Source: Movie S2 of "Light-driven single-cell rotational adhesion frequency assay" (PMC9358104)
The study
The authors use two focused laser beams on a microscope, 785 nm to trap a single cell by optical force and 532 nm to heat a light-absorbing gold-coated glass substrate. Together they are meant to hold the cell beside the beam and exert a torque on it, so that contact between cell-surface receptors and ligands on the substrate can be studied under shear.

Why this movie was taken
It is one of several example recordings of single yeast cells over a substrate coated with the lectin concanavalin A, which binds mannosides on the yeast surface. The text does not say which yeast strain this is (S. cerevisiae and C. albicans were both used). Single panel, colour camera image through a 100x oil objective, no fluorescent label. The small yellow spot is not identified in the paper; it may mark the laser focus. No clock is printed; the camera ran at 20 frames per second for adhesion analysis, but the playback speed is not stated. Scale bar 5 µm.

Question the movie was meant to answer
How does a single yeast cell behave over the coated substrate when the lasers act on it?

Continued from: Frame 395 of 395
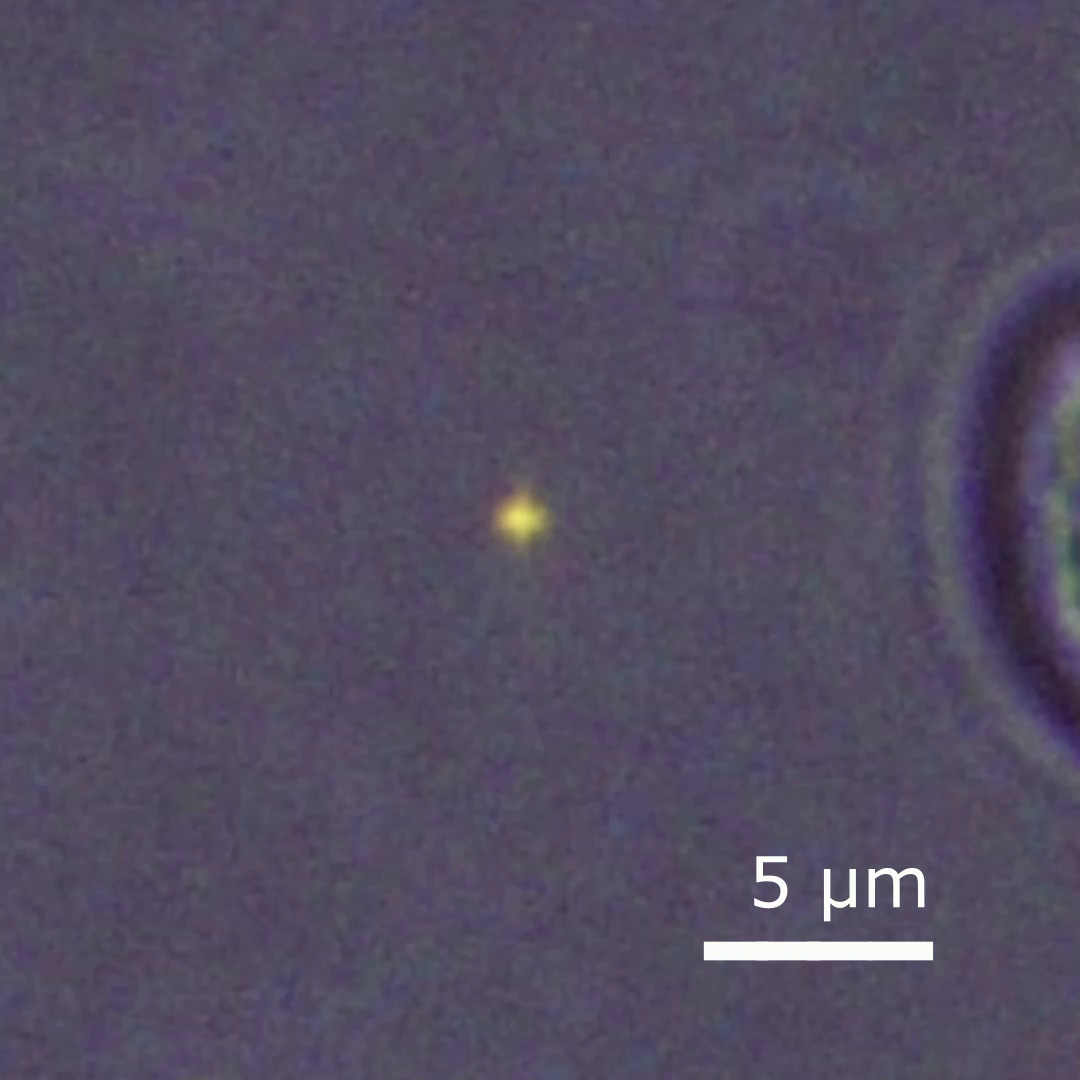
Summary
The yeast wall presents mannose-rich mannoproteins that concanavalin A can bind through weak, reversible contacts. The cell has no motility of its own, so lasers, flow or stage movement must drive its travel. From frame 76 to 223 (about 5 s; the opening title says real time), it was drawn from roughly 8 to 0.6 µm from the presumed laser focus while the substrate speck stayed still. Still free, its long axis swung about 12° one way and 17° back. Whether the long-range pull was thermal or optical is not shown.

As the cell came over the beam its interior pattern changed within about 0.2 s, probably a slight roll, tip or height change, and at frame 223 both this and the travel stopped abruptly. It then stayed still for about 3.2 s: centre within about 0.02 µm, long axis steady to about 2° after a final small turn, interior pattern constant. The on-screen clock ran from 0.026 to 3.238 s over this period. In frames 320-322 the cell left the focus, at first in step with the speck, so the stage probably moved. The field was empty in frames 323-349. A cell re-entered at frame 350 with a matching flank in the same orientation, and stayed there apart from a slow 0.2 µm shift.

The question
The movie answers the question in large part. It shows an unanchored cell being drawn over the coated substrate (frames 76-221), then stopping abruptly and staying fixed over the beam (frames 223-319) with no sustained rolling or turning. In companion recordings of this assay, cells over the beam, also with the focus inside their outline, change their interior pattern within 0.2-0.3 s as they roll. The difference fits the authors' title, direct adhesion: the wall binds on arrival instead of rolling first.

Three observations support bonding: the sudden stop without later rolling, the cell's step with the speck to within about 0.05 µm (frame 320), and its return about a second later with its tilt unchanged to about 1° (frames 350-395). They do not prove it. The recording does not show whether the heating beam was on, fluid could carry a weakly trapped cell, and no lectin-free control is included. Bond strength under rotational shear is not measured here.

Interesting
1. The cell approaches from 8 µm and speeds up, from roughly 0.7 to 6-7 µm/s. Published accounts of this assay credit the 785 nm gradient force with capture and heat-driven flow with rotation (PMC10189788), yet gradient forces should be weak so far from a focus. I am sure of the acceleration, not the cause. Test each laser alone, uncoated gold, and tracer beads.

2. The cell goes from near-peak speed to rest within one to three frames, and its interior stops changing at the same moment. Mannan-lectin bonds forming in under 0.1 s, or simple contact with the substrate, could do this. The stop is clear; bonding is the likelier cause. Repeat with free mannose, without lectin, or in mannan-deficient mutants, with the heating beam's state recorded.

3. The bright interior spot keeps its place in the cell through the late approach, shifts by 0.2 µm or so toward the long axis on arrival, then stays fixed, even when the cell leaves the beam. It may be a dense granule, such as a lipid droplet or polyphosphate body, or light focused by the cell. My confidence in its identity is low. Use lipid and polyphosphate dyes with a focus series.

